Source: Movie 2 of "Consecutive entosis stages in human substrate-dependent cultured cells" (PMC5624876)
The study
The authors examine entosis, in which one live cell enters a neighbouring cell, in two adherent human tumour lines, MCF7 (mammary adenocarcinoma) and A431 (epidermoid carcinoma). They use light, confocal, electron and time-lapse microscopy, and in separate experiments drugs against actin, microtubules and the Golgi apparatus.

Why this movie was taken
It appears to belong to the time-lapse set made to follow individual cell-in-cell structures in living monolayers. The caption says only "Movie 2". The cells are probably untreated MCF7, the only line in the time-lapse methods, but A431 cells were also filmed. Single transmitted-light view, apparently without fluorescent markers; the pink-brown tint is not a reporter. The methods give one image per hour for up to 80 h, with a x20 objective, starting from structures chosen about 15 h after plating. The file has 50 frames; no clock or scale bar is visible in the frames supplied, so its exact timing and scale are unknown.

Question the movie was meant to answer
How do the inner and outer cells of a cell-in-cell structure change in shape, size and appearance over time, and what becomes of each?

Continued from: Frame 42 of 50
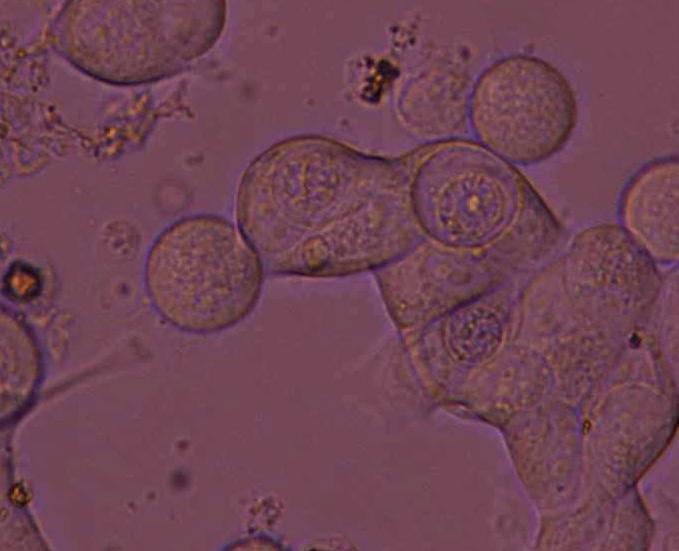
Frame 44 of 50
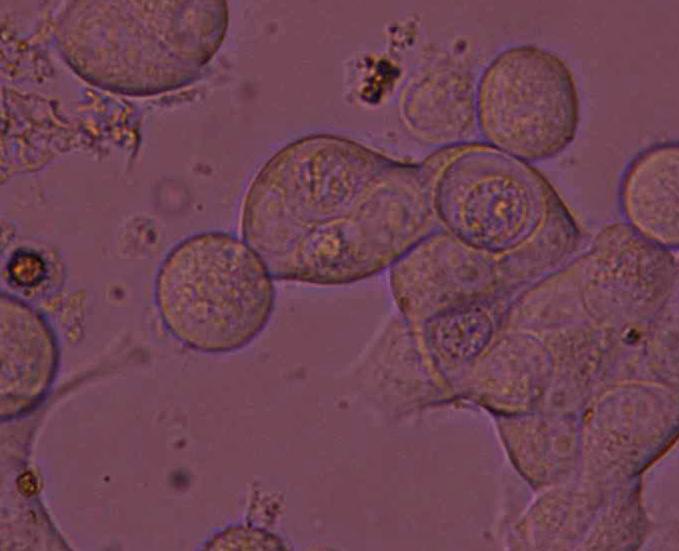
The two cells of the left cluster reorganise their contents while the central occupant stays whole. By the last frame a bright curved border separates them clearly. On one side, the left host holds its granular occupant and a pale, rounded nucleus. On the other, the second cell's inclusion has moved inward to overlie the granular oval, and that cell's own pale nucleus lies beyond it. The oval looks compact only because the inclusion covers it, so condensation cannot be judged here. The left occupant again shows a dark bar but neither shrinks nor fragments.

Both clusters shift toward the carcinoma patch as it pulls inward, carrying the central occupant along. Its vacuole keeps its width, and its bright spot becomes curved within the same granular ring, so this still looks like internal remodelling rather than digestion.

The patch's free edge now shows a broader thin fan, probably a lamella probing the substrate, so adhesion is not simply failing. It emerges beneath the crescent-shaped neighbour's ridge-like tail, next to the tapered cell. The sphere beside the left host slides along it without entering. Beyond the debris, a large rounded cell again shows an oblique inner boundary, possibly another cell-in-cell structure or merely overlap.

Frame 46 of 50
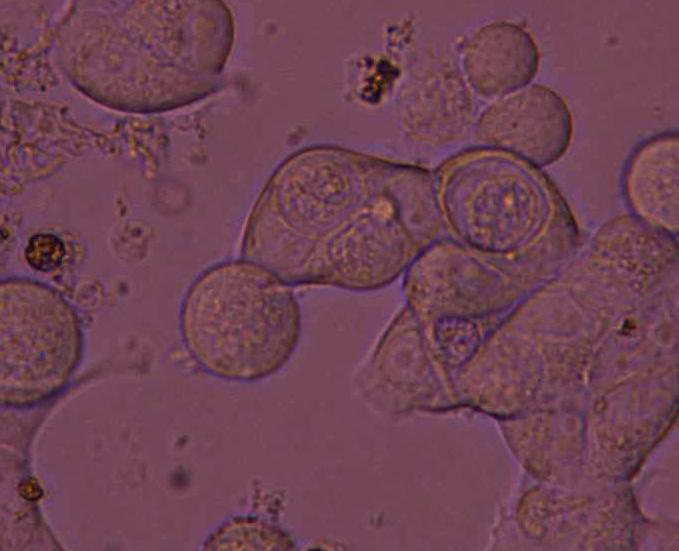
The sphere next to the central host divides. It was a slightly oval ball at frame 44, and at frame 45 two smaller, smooth, touching spheres occupy its place. Their summed volume, estimated from their diameters, is within about 10% of the parent's, so cytokinesis is likelier than a second cell drifting in or one cell being pinched by its neighbour. At least this round cell was therefore probably mitotic, and my doubt about mitosis does not extend to every sphere. The daughters are unequal, roughly 1.6 to 1 in volume, and stay round, which may reflect skewed division or weak substrate adhesion.

In the cell beneath the left host, the inclusion slides off the granular oval, which is now seen whole with a sharp rim, while that cell's pale nucleus lies beyond both. The left host's own occupant is unchanged. The central occupant remains whole in an unshrunken vacuole, against progressive condensation.

In the patch, the tapered cell's granular disc becomes smaller and angular, probably squeezed between thickening neighbours, though condensation is possible. The cell forming the lamella thickens and reveals a smooth, pale nucleus with a nucleolus.

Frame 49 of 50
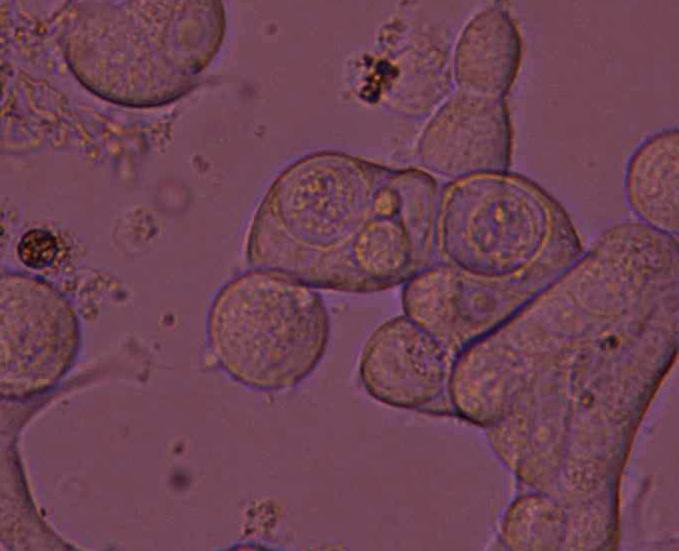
The cell beneath the left host now carries a body that is probably condensing. Its granular oval loses roughly a quarter of its diameter between frames 46 and 49, ending as a small, round, sharply rimmed body beside the inclusion, while that cell's pale nucleus persists on the far side. The nucleus being separate, an internalised cell or fragment undergoing degradation is the likeliest reading; an oval turned end-on is possible, and no lysosomal marker tests it. The left host's own occupant keeps its spots and a broad, clear outline.

The central occupant remains whole in a vacuole that has not narrowed, so its death or escape has yet to be seen.

The two daughters lose their roundness and broaden while still in contact, as expected of post-mitotic respreading, which is compatible with division.

In the patch, the lamella cell withdraws its fan and rounds up, and the granular disc slides beneath the crescent-shaped neighbour's tail to lie beside that cell's pale nucleus. The tapered cell and lamella are therefore probably one cell, with the disc as its occupant. The disc is now about a third narrower than for most of the movie, so it too may be condensing, though compression could contribute. Neighbouring scalloped edges smooth out, probably through tighter adhesion.

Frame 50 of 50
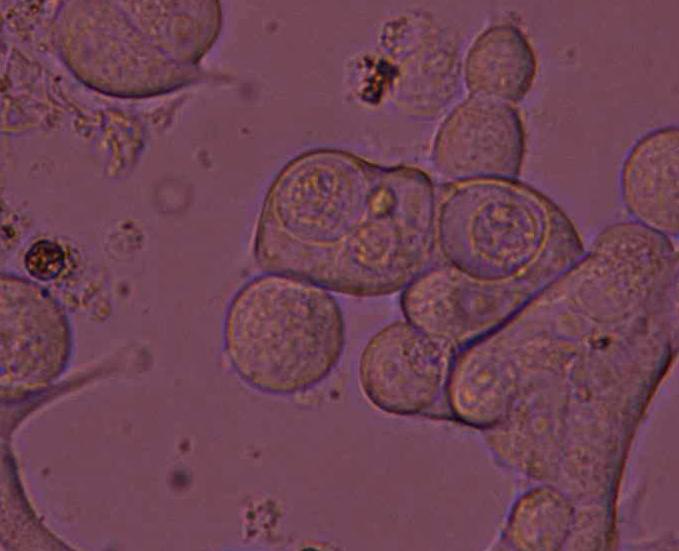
The two probable daughter cells above the central host partly round up again, narrowing their contact, while the lower one still sits broadly on the host. Their spreading was therefore transient and adds little support for division, though the earlier one-to-two split still does. Cortical tension probably outweighs their weak adhesion.

In the cell beneath the left host, the granular body loses its sharp rim and shows distinct spots but does not regain its former size, so its compaction outlasts the change in focus. The left host's own occupant stays broad and clearly outlined. The cluster draws in its outer side and sharpens its upper notch, so its cortex remains contractile. In the patch, the small granular disc still lies beside its rounded host's pale nucleus. The large rounded cell beyond the debris again shows an oblique inner boundary, with a crescent-like part tapering to a tail; partial wrapping or two overlapping cells could explain it.

The movie ends with the central occupant whole and its vacuole no narrower than at the start. Long coexistence is thus the outcome seen here, without escape, division or proven digestion of that occupant; its later fate remains unknown.

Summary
In entosis as described elsewhere, cadherin adhesion and RhoA-ROCK actomyosin contraction drive a live epithelial cell into its neighbour, where it occupies a vacuole and may survive, divide, escape or be digested. Entry was not filmed here: the central pair was already formed at frame 1. Its occupant stayed whole to frame 50, about 48 h if imaging was hourly (frame 20 repeats frame 19). The adjoining left host kept its granular occupant throughout, with its own pale nucleus beside it. A third cell, in the lower patch, probably also held an occupant, a granular disc lying apart from a pale nucleus.

The surrounding monolayer changed far more. Flat cells rounded into smooth spheres (frames 3-18). The former spindle cell probably began apoptosis at frame 12 and became a ghost at frame 31. The lower patch contracted into a compact mass (frames 40-50). One sphere apparently divided at frame 45. No entry was seen, but a rounded cell vanished after frame 32 as a granular body appeared in the cell beside it.

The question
The movie answers partly. It clearly shows long coexistence: the central occupant remains round in a vacuole that never lastingly narrows, without fragmentation, division or escape. Its centre became coarser and brighter, but its size fluctuated and focus may contribute. In the paper's companion movie, by contrast, a labelled inner cell breaks up and ends small. Release and division of inner cells are minority outcomes in MCF7 (12-18% released across MCF7 and MCF10A, 9% dividing in MCF7; PMC10907354). The central host stayed contractile and probably kept its nucleus in its tapering end.

Two smaller bodies did shrink late. The granular body beneath the left host lost about a quarter of its diameter (frames 46-49), and the third cell's disc about a third (frames 42-50). Both fit degradation of internalised material, but compression or turning is possible. Without markers, neither viability nor vacuole acidification can be judged.

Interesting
1. The sphere that apparently divided at frame 45 had been round since frame 10, about 34 h if hourly, far beyond ordinary mitosis. Interphase cells also round up when they lose adhesion (PMC10165398), so it may have detached first and divided later, or been arrested. The two daughters together matched its volume, though unequally. Division is likely, arrest a guess. Histone and tubulin reporters with faster imaging would separate these.

2. The apoptotic cell lay beside living cells for 18 frames and lysed uncleared, yet the rounded cell of frame 32 disappeared within one frame, followed by a new granular body next door. Either it lysed too and the body is unrelated, or some corpses are taken up quickly. Confidence in uptake is low. Membrane labels, Annexin V and pH-sensitive corpse labelling at intervals of minutes would test it.

3. Widespread rounding produced no visible entry of a live cell. In other epithelia, detached interphase cells hardly penetrate adherent hosts, whereas mitosis drives entosis in adherent MCF7 (PMC5505699), so rounding alone may be insufficient. Culture or light stress may have caused the rounding. Confidence is low, given one field. Unilluminated controls, adhesion reporters and counts across many fields would help.

